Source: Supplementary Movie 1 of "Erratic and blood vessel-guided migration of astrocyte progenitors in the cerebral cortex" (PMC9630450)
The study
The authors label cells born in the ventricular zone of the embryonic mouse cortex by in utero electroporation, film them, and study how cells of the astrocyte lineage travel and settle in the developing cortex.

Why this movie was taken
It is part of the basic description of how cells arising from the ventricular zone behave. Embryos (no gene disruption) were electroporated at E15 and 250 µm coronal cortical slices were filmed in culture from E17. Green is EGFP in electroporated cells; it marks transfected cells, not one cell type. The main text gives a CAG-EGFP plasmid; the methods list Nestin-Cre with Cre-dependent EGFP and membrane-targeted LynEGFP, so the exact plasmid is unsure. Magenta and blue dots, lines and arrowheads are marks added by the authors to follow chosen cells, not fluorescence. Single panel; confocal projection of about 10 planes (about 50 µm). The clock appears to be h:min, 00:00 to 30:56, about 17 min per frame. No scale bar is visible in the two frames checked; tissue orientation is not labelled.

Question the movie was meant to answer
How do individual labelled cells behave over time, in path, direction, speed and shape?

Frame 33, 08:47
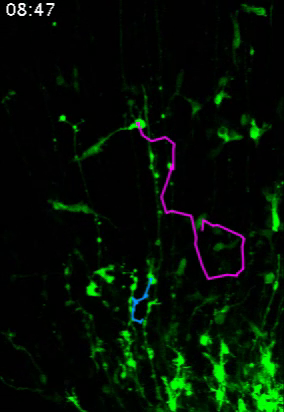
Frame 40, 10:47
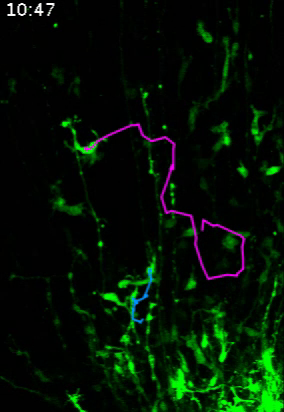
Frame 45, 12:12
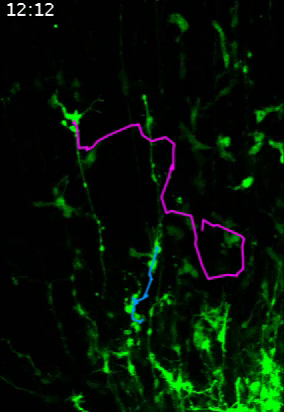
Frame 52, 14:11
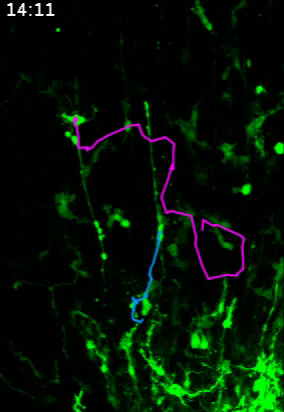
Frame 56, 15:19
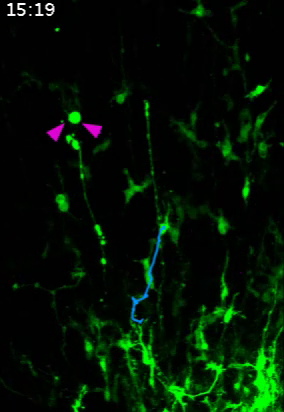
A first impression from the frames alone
Two cells meet, part, migrate separately for hours, then round up for division almost together. Frames: two bright cells come to abut by about 08:13-08:47 and reshape together until 10:47. One then climbs beside the second marked cell and leaves for the next fibre; the other stays behind and climbs later. The stay-behind cell is a sphere at 17:35 and two bodies at 18:09. The leaver is a sphere at 17:52 and two bodies at 18:43, clearer by 19:52. Known: sister progenitors can keep similar cell-cycle timing. Inference: these may be sisters born before filming, or their timing may have been aligned by contact or a local signal. One coincidence can be chance, their common birth was not seen, and the second division is less certain because of overlap.

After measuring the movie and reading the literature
Two possible sister cells divide almost together
In one film of an embryonic mouse cortex slice, one pair of roaming cells that was already joined when filming began parted, touched again hours later, parted again and then divided within about half an hour of each other; they may be sisters, but their birth was not filmed.

The observation holds for one pair in one movie. The tests that would settle its cause, a filmed birth, a clonal label and a set of known sister pairs, cannot be made here.

Two bright cells touch through long processes at 07:39, stay close until about 10:47, and part. The stay-behind cell is a sphere at 17:35 and two bodies at 18:09; the leaver is a sphere at 17:52 and two bodies by 18:26-18:43. The gap is 17-34 minutes, with the cells 77-84 pixels apart beforehand. The leaver links automatically through all 19 steps back to frame 46. The stay-behind cell is ambiguous near the blue-marked cell at frames 60-63 and was followed by eye.

Back-tracking suggests this was a reunion. In the first frames the two appear as one two-lobed body that parts at about 01:08-01:25, and they are about 100 pixels apart before meeting again. One link is weak: the left cell dims at frames 7-8 and automatic linking fails there. Both cells are small after parting and larger at rounding, and two control cells do not grow; but another cell divides without growing, so size is poor proof of recent birth.

Sisters with inherited timing remain the best reading, at about 60%. In culture, most sibling mouse E15 spinal cord progenitors divide within a few hours of each other, with cycles of 15-18 h by the third generation. Several counts weaken the case. Of two pairs joined at the first frame that I followed, one divided together. A seemingly separate cell divides at 17:00-18:09, and four local divisions fall within about 3 h. Unrelated cycling cells would divide this close about 6-7% of the time, and this pair was picked afterwards. Contact as the timer has no support: neither of two comparison pairs, one here and one in Movie 4, was seen to divide together, though their histories are unknown.

The paper reports that erratically migrating cells divide and that daughters wander, in Fig. 1a, Fig. 2a and Supplementary Fig. 1c. I found no mention of this pair, sister timing or renewed contact. What remains new is a single tissue example of possible sisters that part, touch again and part before dividing close together. Whether they truly sought each other, and whether that mattered, is untested.

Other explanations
1. Chance, perhaps with a shared rhythm from electroporation or slicing (about 30%). Two unrelated cycling cells divide within 2 frames about 6-7% of the time for 16-20 h cycles, before allowing for after-the-fact choice. Four local divisions fall within about 3 h. Of their 6 pairings this pair has the smallest gap on nominal times, but the right-hand cell's time is uncertain by 5 frames, so the rank is not firm.
2. Contact or local signal sets the timing (about 5%). Contact or nearness without seen joint division: 0 of 2 comparison pairs, namely Movie 4 and the right-hand pair touching at f41 (11:04), of which one divides at f61-66 and the partner enters a crowd with no joint division seen. Histories are unknown and the second partner is lost.
3. Broken identity (about 5%). The weak spots are f7-9 for the left cell and f60-63 for the stay-behind cell; the second division being mere overlap is unlikely because both daughter pairs separate.

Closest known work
PMC6078350 (opened at search words), nearest: lineage trees of mouse E15 spinal cord progenitors in culture; most sibling cells divided synchronously within a few hours' difference, third-generation cycles 15-18 h. Same: sibling near-synchrony and similar cycle length. Differs: dish, spinal cord, birth seen. Left as new: one slice example in which probable sisters part, touch again and part before dividing.
PMC9630450 (source, opened): dividing erratic cells, no sister comparison.
PMC6814723 (not opened, abstract): astrocyte clones disperse and intermix.
PMC9708068 (not opened, abstract): sister cells in gut organoids proliferate symmetrically.

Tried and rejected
Automated sphere detection for a division rate misses and overcalls, so it only listed candidates. First meeting at about 08:13: rejected by eye, the cells appear joined at the start. Second division as overlap: rejected. Movie 4 as a second case: rejected, only one cell divides. Growth as proof of recent birth: rejected as weak, since another cell divides without growing. Known sisters as a timing control: the marked cell's daughters do not divide again in about 14 h of remaining film, so 0 of 1 was testable; whether they touch again at f100-106 cannot be told because a dim cell lies between them.

